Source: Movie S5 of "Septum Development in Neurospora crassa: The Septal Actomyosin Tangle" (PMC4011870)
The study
The authors tag actin, myosin, tropomyosin and other proteins with GFP in the filamentous fungus Neurospora crassa and film living hyphae by laser scanning confocal microscopy, to follow how septa (the cross walls that divide hyphae into compartments) are made.

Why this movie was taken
It follows the class II myosin MYO-2 in a living hypha over time. The strain expresses MYO-2-GFP (green, the only channel); no drug treatment or mutant comparison is described. Hyphae were grown on Vogel's minimal medium and imaged by the inverted agar block method. Single panel; a printed arrow labelled 'Growth' points left, the direction of hyphal growth. The caption mentions a leading hypha and a branch. 88 frames; no clock is printed and the frame interval is not stated for this movie (the paper's time-lapses used 0.5 to 13 s between scans). A scale bar is drawn, but its length is not given.

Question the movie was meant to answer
Where is MYO-2 in the hypha, in what form, and how does its distribution change over time?

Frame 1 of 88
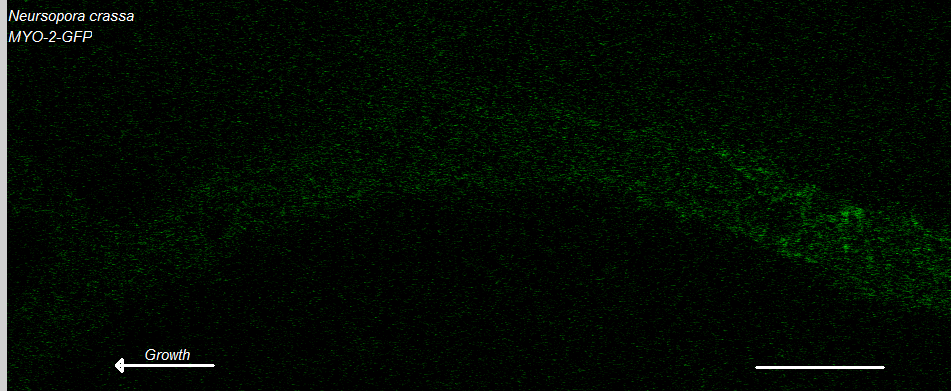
A Neurospora hypha is a tube of shared cytoplasm that extends at its tip and is divided behind by septa, cross walls with a central pore that can be plugged after injury. MYO-2 is its class II myosin, a two-headed motor that forms bipolar filaments and slides actin filaments past one another. In other fungi, myosin II, actin and tropomyosin build a cortical ring at the division site, and its constriction is coupled to inward wall synthesis. Here MYO-2-GFP reports where the motor is and whether it is dispersed or assembled, so the movie can show how a tubular cell with no division site at its tip gathers its contractile machinery.

At the start, MYO-2 is unevenly distributed along the hypha. Toward the growing end it gives only a weak, diffuse signal, probably a dispersed cytoplasmic pool. Farther back it is more concentrated, with brighter specks and short, irregular strands, several along the hyphal edges, which suggests assembly with actin at the cortex. No compact band or ring crosses the hypha, so I see no septum being built yet. The rear enrichment could mark a future septal site, or simply a better-focused stretch; the noise in this single scan leaves individual filaments uncertain.

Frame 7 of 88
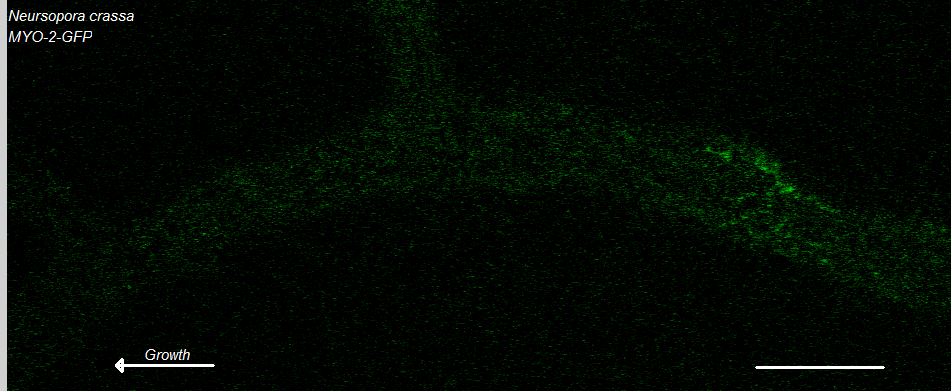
MYO-2 is drawing its cortical strands into a shorter stretch of hypha. The forward limit of the strand zone stays roughly fixed, while the rear clears: one rear patch is lost within a few scans, and a strand farther back persists longer before disappearing, leaving diffuse signal. The strongest patch creeps slightly tipward and, by now, joins other bright segments along one side of the hypha, with fainter strands extending across toward the opposite side.

Because individual patches persist through several scans, they are real assemblies rather than noise, which weakens the earlier focus explanation. Probably bipolar MYO-2 filaments are pulling on cortical actin and gathering it into a loose network, with turnover removing strands at the rear; one channel cannot separate sliding from disassembly. No ring has formed yet.

The branch ahead carries only diffuse MYO-2. It came into view complete within one scan, so refocusing, not growth, explains its appearance.

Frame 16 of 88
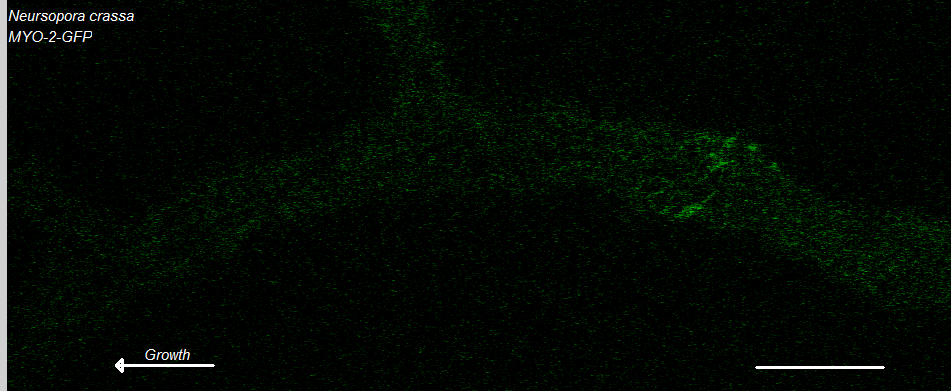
MYO-2 is reorganising from edge patches and scattered strands into longer cables that span the hypha. A bright assembly on one side first anchors curved strands bowing toward the rear. These become a nearly straight, oblique cable reaching the opposite side by frame 13, and by frame 16 it has broken into brighter segments with a patch at each side. The straightening suggests tension, probably from MYO-2 filaments pulling on actin, although replacement of one strand by another could look similar.

The network also moves tipward while the branch junction stays put, and more on the side opposite the original patch, so it is not firmly attached to the wall. My earlier "fixed" forward limit no longer holds. Tipward cytoplasmic flow, actomyosin pulling or rear loss with forward assembly could each produce this shift. A single optical plane cannot tell whether the cables run along the cortex or through the cytoplasm. The network remains oblique and loose, not yet a ring.

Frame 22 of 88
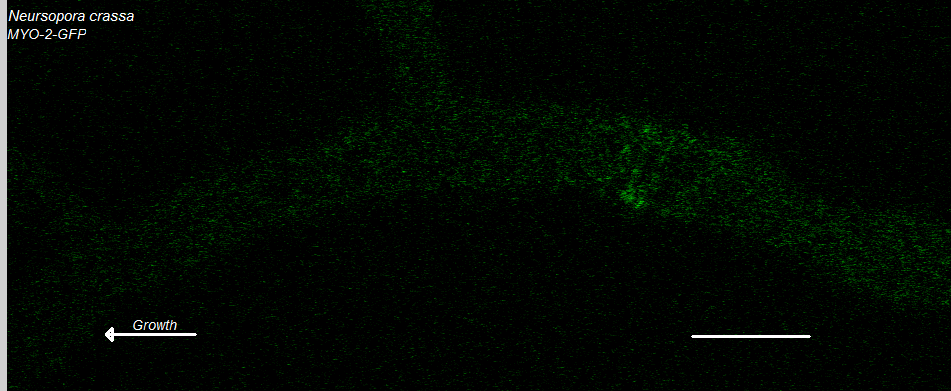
MYO-2 is reassembling its loose network into narrower, more transverse cables nearer the branch. The long oblique cable first gives way to many short strands spread along the hypha. By frame 21, two slender cables cross most of the hypha and converge on a bright patch at the edge opposite the branch. By frame 22, the remaining cables are closer together and less oblique, and the strands behind them have faded into diffuse signal.

The zone has moved tipward by about 0.7 of a hyphal width while the branch junction stays put. Along the edge opposite the branch, the dominant patch creeps forward until frame 19, when several weaker specks already lie ahead of it. At frame 20 two of those specks brighten as the old patch fades nearly in place. This handover shows that MYO-2 advances at least partly by loading onto new sites ahead and leaving old ones behind, although the slow creep before it could be flow or pulling.

Alignment by MYO-2 sliding actin filaments, plus loss of poorly aligned strands, could produce this ordering. The cables may be a ring precursor, but the array is still open and patchy, with no visible constriction.

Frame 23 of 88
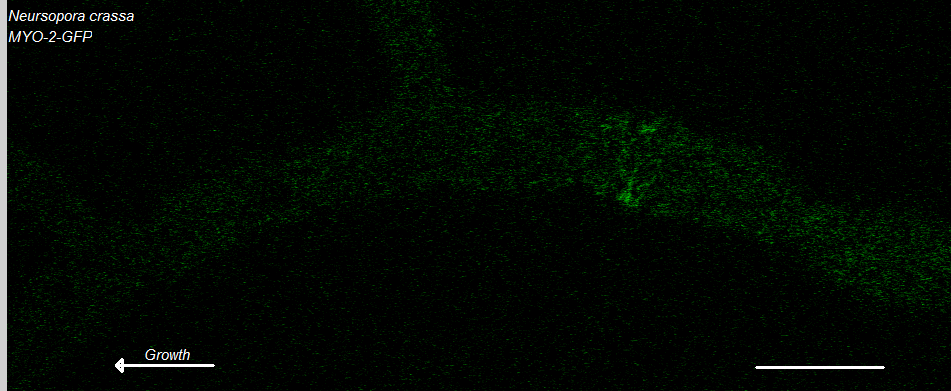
MYO-2 keeps its loose transverse array, with only modest change over this step. The same bright patch persists at the edge opposite the branch, very slightly farther tipward. From it, segmented cables still fan out toward the branch-side edge, where a separate patch remains and faint strands now also lie a little ahead of it. The array is therefore narrow at one edge and splayed at the other. One possibility is that MYO-2 filaments have gathered actin more completely on one side; another is that the optical plane cuts a tilted, uneven array.

The step is no larger than those before it, so the network is still being remodelled gradually, strand by strand, rather than collapsing at once into a ring. MYO-2 elsewhere stays diffuse, and there is still no closed ring or constriction.

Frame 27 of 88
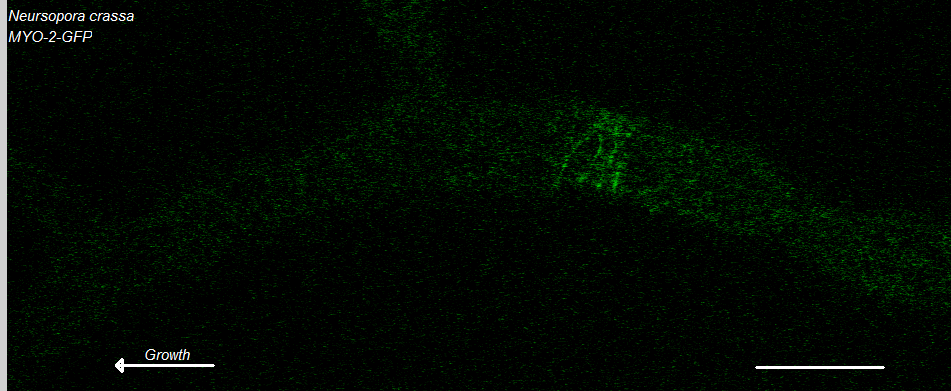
MYO-2 is redistributing from a bright edge patch into several distinct cables that cross the hypha. The patch opposite the branch holds through frame 24, then extends inward as a short, straight cable by frame 25. A second cable appears just ahead of it by frame 26. A speck farther forward is followed by a thin oblique strand across much of the hypha by frame 27. The rear cables are now nearly transverse, and the patch is less dominant.

The fan in my last note has reversed: cables now draw together at the branch-side edge and spread at the opposite edge. This argues against one fixed gathering point. The branch-side rear patch shifts tipward and fades into the array, leaving mostly diffuse MYO-2 behind a sharper rear limit.

Probably MYO-2 sliding aligns and straightens actin at the rear while new strands assemble or are recruited ahead, although strands moving into focus could contribute. The cables may be partial hoops along the cortex, but they have not merged into one ring, and the hypha shows no constriction.

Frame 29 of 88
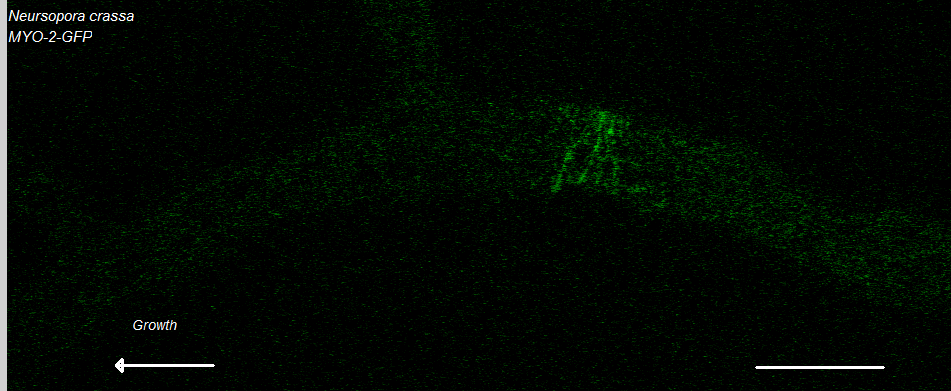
MYO-2 is shifting its weight from the rear cables to the forward ones. The thin oblique strand at the front of the array thickens by frame 28 and is a strong, nearly continuous cable by frame 29. Behind it, a second oblique cable now links a speck already present at the edge opposite the branch to a bright node at the branch-side edge. The two rear cables, strongest before, become dimmer and more segmented.

The forward cable's foot at the edge opposite the branch barely moves as it brightens, and the rear cables fade roughly in place. This favours local recruitment ahead and loss behind over wholesale sliding, although slight refocusing of tilted hoops could contribute. The fan spreading from the branch-side edge persists, and the strongest cables are oblique again, so the transverse alignment I described was not a steady progression. The array remains unmerged, and the hypha shows no constriction.

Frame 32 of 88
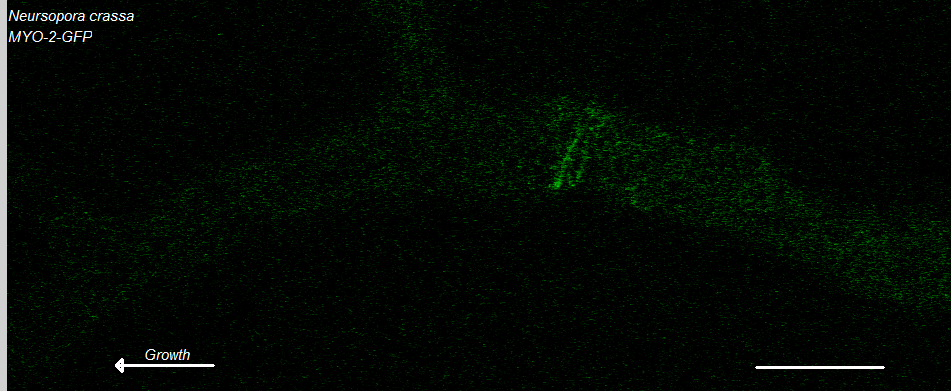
MYO-2 is condensing its open array into a compact pair of cables. The two rear cables fade to faint fragments by frame 31. The two forward cables persist, becoming nearly parallel and closely spaced by frame 32. Along the edge opposite the branch, the array narrows from roughly two-thirds of a hyphal width to about a quarter.

The front cable's foot stays in place, while the second cable's foot lies slightly closer to it. The narrowing therefore comes mostly from losing rear cables, with a smaller contribution from drawing the survivors together. MYO-2 sliding shared actin could do the latter, and the fixed foot may mark a cortical anchor. The bright branch-side node holds through frame 31, then dims and breaks up, so the fan I described is giving way to a band.

This is the most ring-like arrangement so far, but the cables remain oblique and separate, and the hypha is not constricted.

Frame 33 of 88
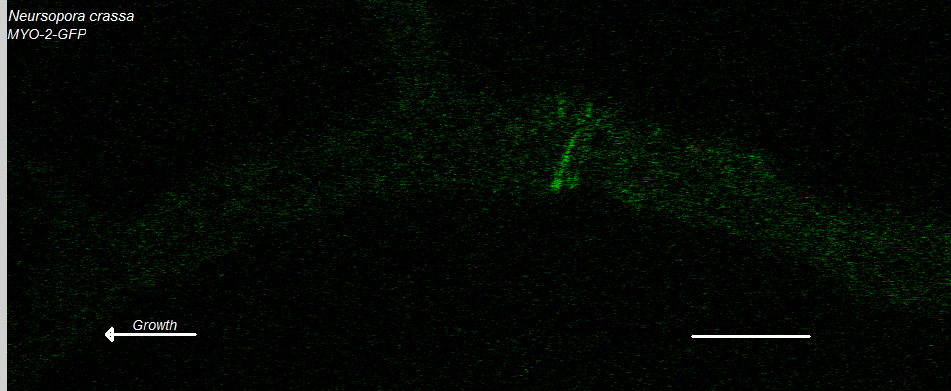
MYO-2 is now concentrated in one dominant cable, continuing the change from array to band. The front cable keeps its position and its foot at the edge opposite the branch. The second cable has lost most of its span, leaving a short stub beside that foot. The two feet stay about as far apart as before, so the rear cable did not simply slide forward as a unit. Either its middle disassembled, or its inner part zipped onto the front cable as MYO-2 crosslinked and slid their actin; one scan cannot separate these, and slight refocusing could also hide a tilted strand.

At the branch-side edge the assembly is still unresolved: short segments sit both at the cable's end and slightly ahead of it, perhaps where other strands meet the cortex. MYO-2 elsewhere remains diffuse, and the hypha is not constricted.

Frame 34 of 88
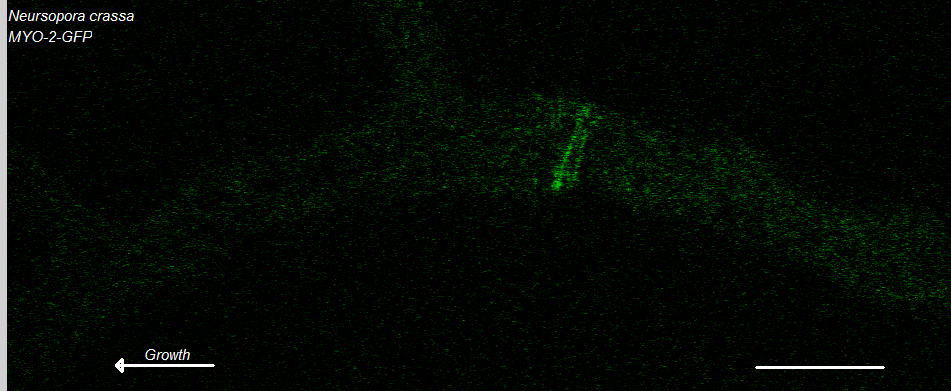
MYO-2 is again arranged as two close, nearly parallel cables spanning most of the hypha, so the contractile array is now a compact double band. The front cable keeps its foot at the edge opposite the branch. The stub beside that foot now continues as a second line toward the branch-side edge, where the two lie closest together. The loose segment ahead of the band has weakened into diffuse signal.

This corrects my last note: the rear cable had not been stably lost or fully zipped onto its neighbour. It may have left the focal plane or thinned briefly, or MYO-2 may have reloaded onto surviving actin between scans.

The separate feet suggest two hoops, or turns of one coil, that have not fused, although a tilted ring could also give two lines. The band is still slightly oblique, and the hypha is not constricted.

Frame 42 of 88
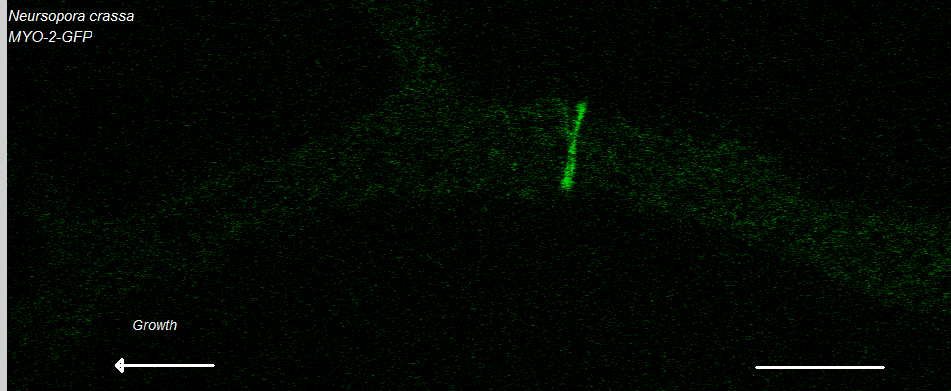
MYO-2 has merged its double band into one compact, bright cable spanning the hypha, probably a contractile ring seen edge-on. At the edge opposite the branch, the front foot moves steadily rearward until the two feet become one by frame 41, while the branch-side end barely shifts. The band therefore pivots until it lies nearly perpendicular to the local hyphal axis. This gradual approach favours zipping together by MYO-2 sliding shared actin over simple loss of one cable. It also corrects my suggestion that the front foot was a firm cortical anchor.

Ahead of the band, several short strands reach in from the branch-side edge through frame 39, so the segment I thought had faded was not lost. By frame 42 they have mostly gone, leaving one faint strand that meets the band partway across, consistent with capture of some strands and disassembly of others.

The ring's brighter ends still reach both hyphal edges, so it has compacted without visibly constricting.

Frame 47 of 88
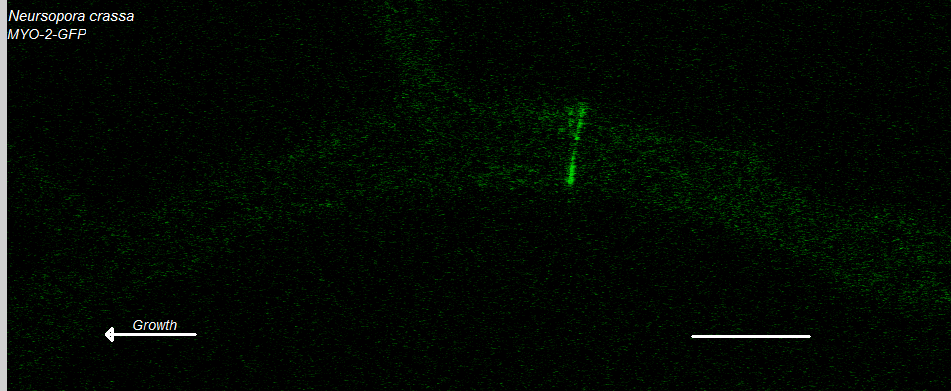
MYO-2 is holding its ring in place and tightening it into a thinner, straighter line rather than visibly closing it. The foot opposite the branch creeps slightly farther rearward while the branch-side end stays put, so the pivot toward a perpendicular plane continues but has nearly finished. This slowing suggests the actin filaments are now largely aligned, leaving MYO-2 less slack to gather.

The ring is also dimmer along its middle, while its feet stay brighter. Further packing, some loss of MYO-2 or bleaching could explain the thinning. A hoop seen edge-on should look brightest at the hyphal sides, although a slight focus shift could produce the same contrast.

One short, patchy strand persists just ahead of the ring at the branch-side edge, so capture of stray cables is incomplete there. The ring's span is at most marginally shorter, too little to call constriction, and diffuse MYO-2 remains on both sides.

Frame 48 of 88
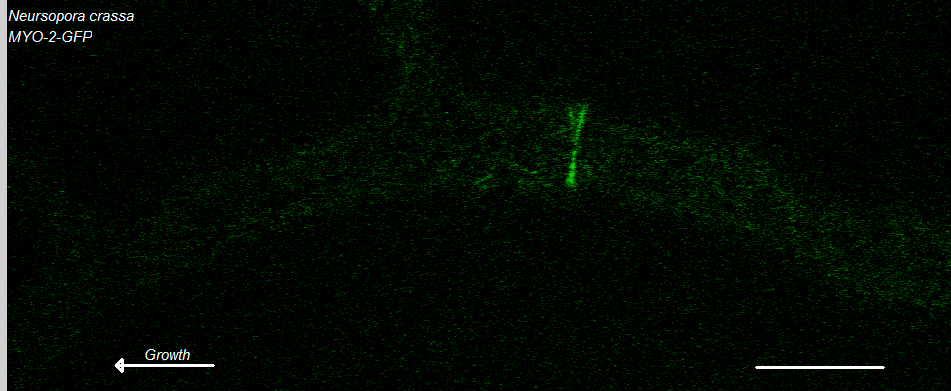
MYO-2 is keeping its ring in place while the last stray strand ahead of it connects to it. At the branch-side edge, the patchy strand of the last note now slants from its own foot into the ring about a quarter of the way across, making a Y. The two feet remain apart, so the strand is probably zipping onto the ring from its inner end outward as MYO-2 slides shared actin, the same route that seemed to merge the double band. A tilted strand coming into focus could look similar.

Faint short streaks also lie within about a hyphal width ahead of the ring, near the edge opposite the branch. They may be small MYO-2 assemblies not yet gathered or newly formed, but one noisy scan cannot establish that.

Both ends of the ring hold their positions, so the pivot has paused and there is no constriction.

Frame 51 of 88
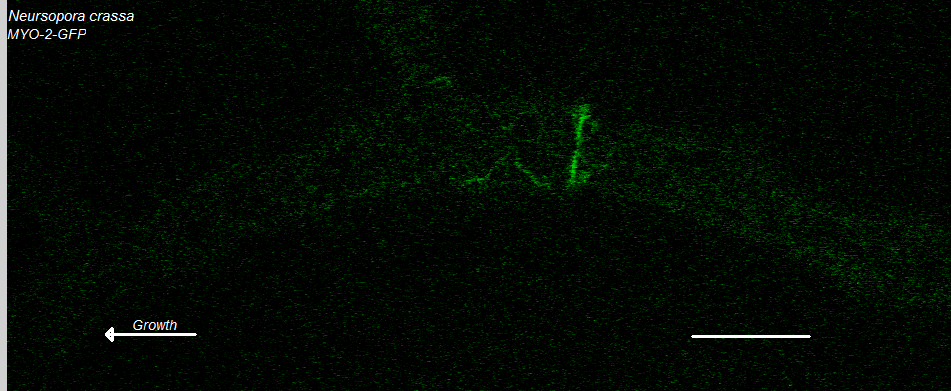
MYO-2 keeps its ring in place while building a second set of cables ahead of it. The faint streaks near the edge opposite the branch persist through every scan and lengthen by frame 51 into two slender strands. These slope inward from that edge and nearly meet partway across the hypha, so my doubt that they were real assemblies can be dropped. Their growth in place favours local assembly, probably MYO-2 loading onto cortical actin. A focus shift alone is unlikely, because the hypha farther behind the ring shows no such strands in the same scans. They might feed the existing ring, come from it, or begin a separate array; none of these is settled.

The Y's extra arm breaks up by frame 49 and is largely gone by frame 50, leaving a single line. This fits zipping in or disassembly. By frame 51, short spurs leave the ring's rear side near both feet, so its edges are still exchanging or gathering filaments. A short strand also appears at the branch base, seen in one scan only. The ring still spans the hypha, without clear constriction.

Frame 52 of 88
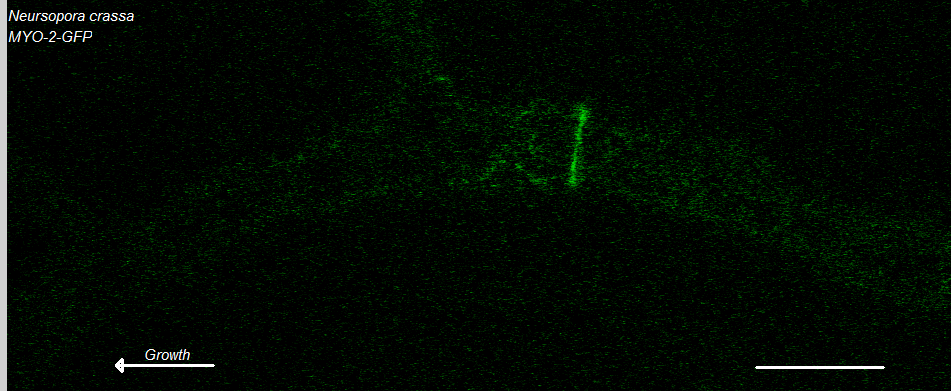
MYO-2 is holding its ring steady while the looser material around it turns over. The ring keeps both feet and its full span, but the short spurs on its rear side have gone, leaving a cleaner single line. They may have been zipped into the ring or disassembled; their loss without obvious brightening of the feet does not decide between these.

Ahead of the ring, the strand nearer to it keeps its place and slope, while the one farther ahead has become dimmer and beaded. Small specks and short segments now lie across more of the hypha, including toward the branch-side edge, so MYO-2 is spreading into a wider loose network rather than gathering into a second ring. The uneven change suggests that each strand gains and loses MYO-2 separately, probably on short-lived actin, although one scan cannot tell a brief dimming from disassembly.

A weak speck persists at the branch base, so the strand there was probably a real cortical assembly, now smaller. Constriction is still not visible.

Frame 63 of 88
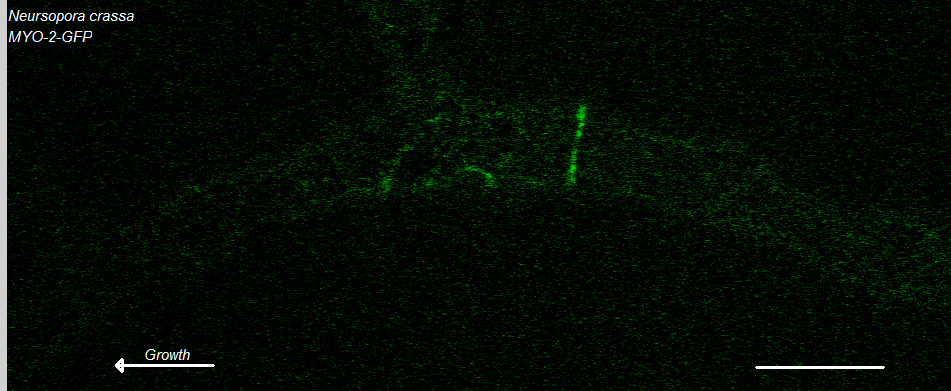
MYO-2 keeps its finished-looking ring while the loose network ahead, at first joined to the ring, separates from it and spreads tipward to the branch junction. Strands touch the ring several times: an arc runs forward from its branch-side foot at frame 53, a strand reaches the opposite foot at frame 55, and thin strands meet its middle around frames 59-61. By frame 63 these contacts are gone. MYO-2 filaments may therefore be leaving the ring, as myosin II strings leave septa in Aspergillus after constriction (PMC3281053); strands that merely catch on it would look alike. The ring keeps both feet and its full span, so no closure precedes this.

Along the edge opposite the branch, a patch about a hyphal width ahead of the ring holds its place from frame 56, while the strands attached to it change shape between scans, lengthening into a curved cable by frame 61 and shortening to an arc by frame 63. A second patch, opposite the branch, also persists, and by frame 63 a faint, broken line runs from it toward the branch base.

These stable feet with changing strands suggest cortical sites where MYO-2 repeatedly loads onto short-lived actin. The array could precede a second septum, but no band has formed.

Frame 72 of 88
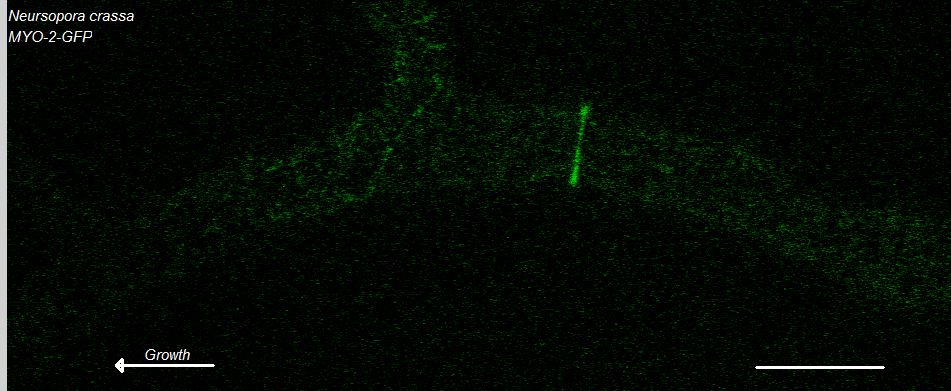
MYO-2 is keeping the ring while the array ahead withdraws toward the branch junction without forming a second ring. From the persistent patch opposite the branch, the faint broken line becomes a straight oblique cable across most of the hypha by frame 65. A curved strand behind it, reaching down from the rear corner of the branch base, is clearest at frame 67 and gone by frame 69. The first cable then weakens, and by frame 72 is a thin broken line running up toward that corner, its lower foot nearly fixed.

The patch a hyphal width ahead of the ring is lost by about frame 66, so it was a temporary site, leaving mostly diffuse MYO-2 between ring and junction. Scattered specks are now more evident in the branch and leading hypha. Probably MYO-2 loads onto actin farther tipward as the rear strands disassemble, though refocusing could contribute.

The ring becomes smoother and thinner, brightest at the foot opposite the branch, but its unchanged span shows no constriction.

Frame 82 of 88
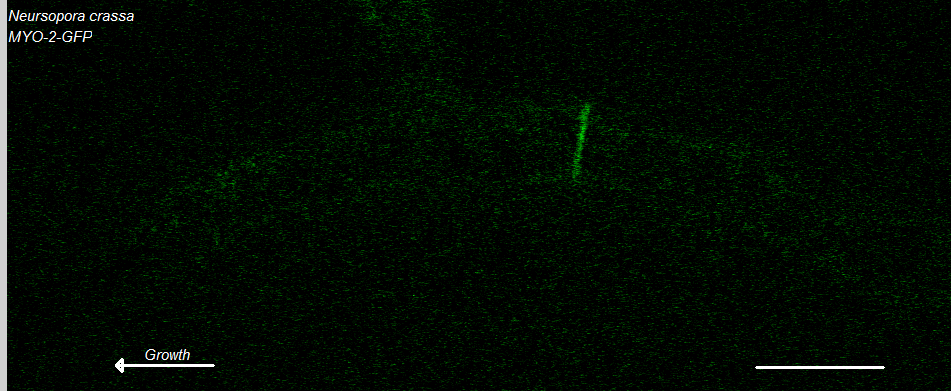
MYO-2 is keeping its ring while the loose array ahead leaves the junction. The cable near the branch base is nearly continuous again at frame 73, splits into shorter oblique strands by frame 75, and by frame 77 the junction holds mainly diffuse MYO-2. In the leading hypha the assemblies lie progressively farther tipward, their centre advancing by more than a hyphal width, with the clearest patches along the branch-side edge. In the branch, short strands and specks are plentiful until about frame 77, then fade largely in place, leaving one patch at the branch's edge away from its base.

So the array enters both arms, but only in the leading hypha does it clearly keep travelling. Probably strands disassemble behind and form ahead; flow could contribute, and both tips lie outside the field, so I cannot say what the array is heading for. Its departure argues against a second septum beside the first.

The ring keeps its bright feet through frame 80. By frame 82 it is slightly broader and more even, while the cytoplasm dims. This fits refocusing nearer the hoop's top or bottom, so its marginally shorter span is not evidence of constriction, nor is the dimming evidence of MYO-2 loss.

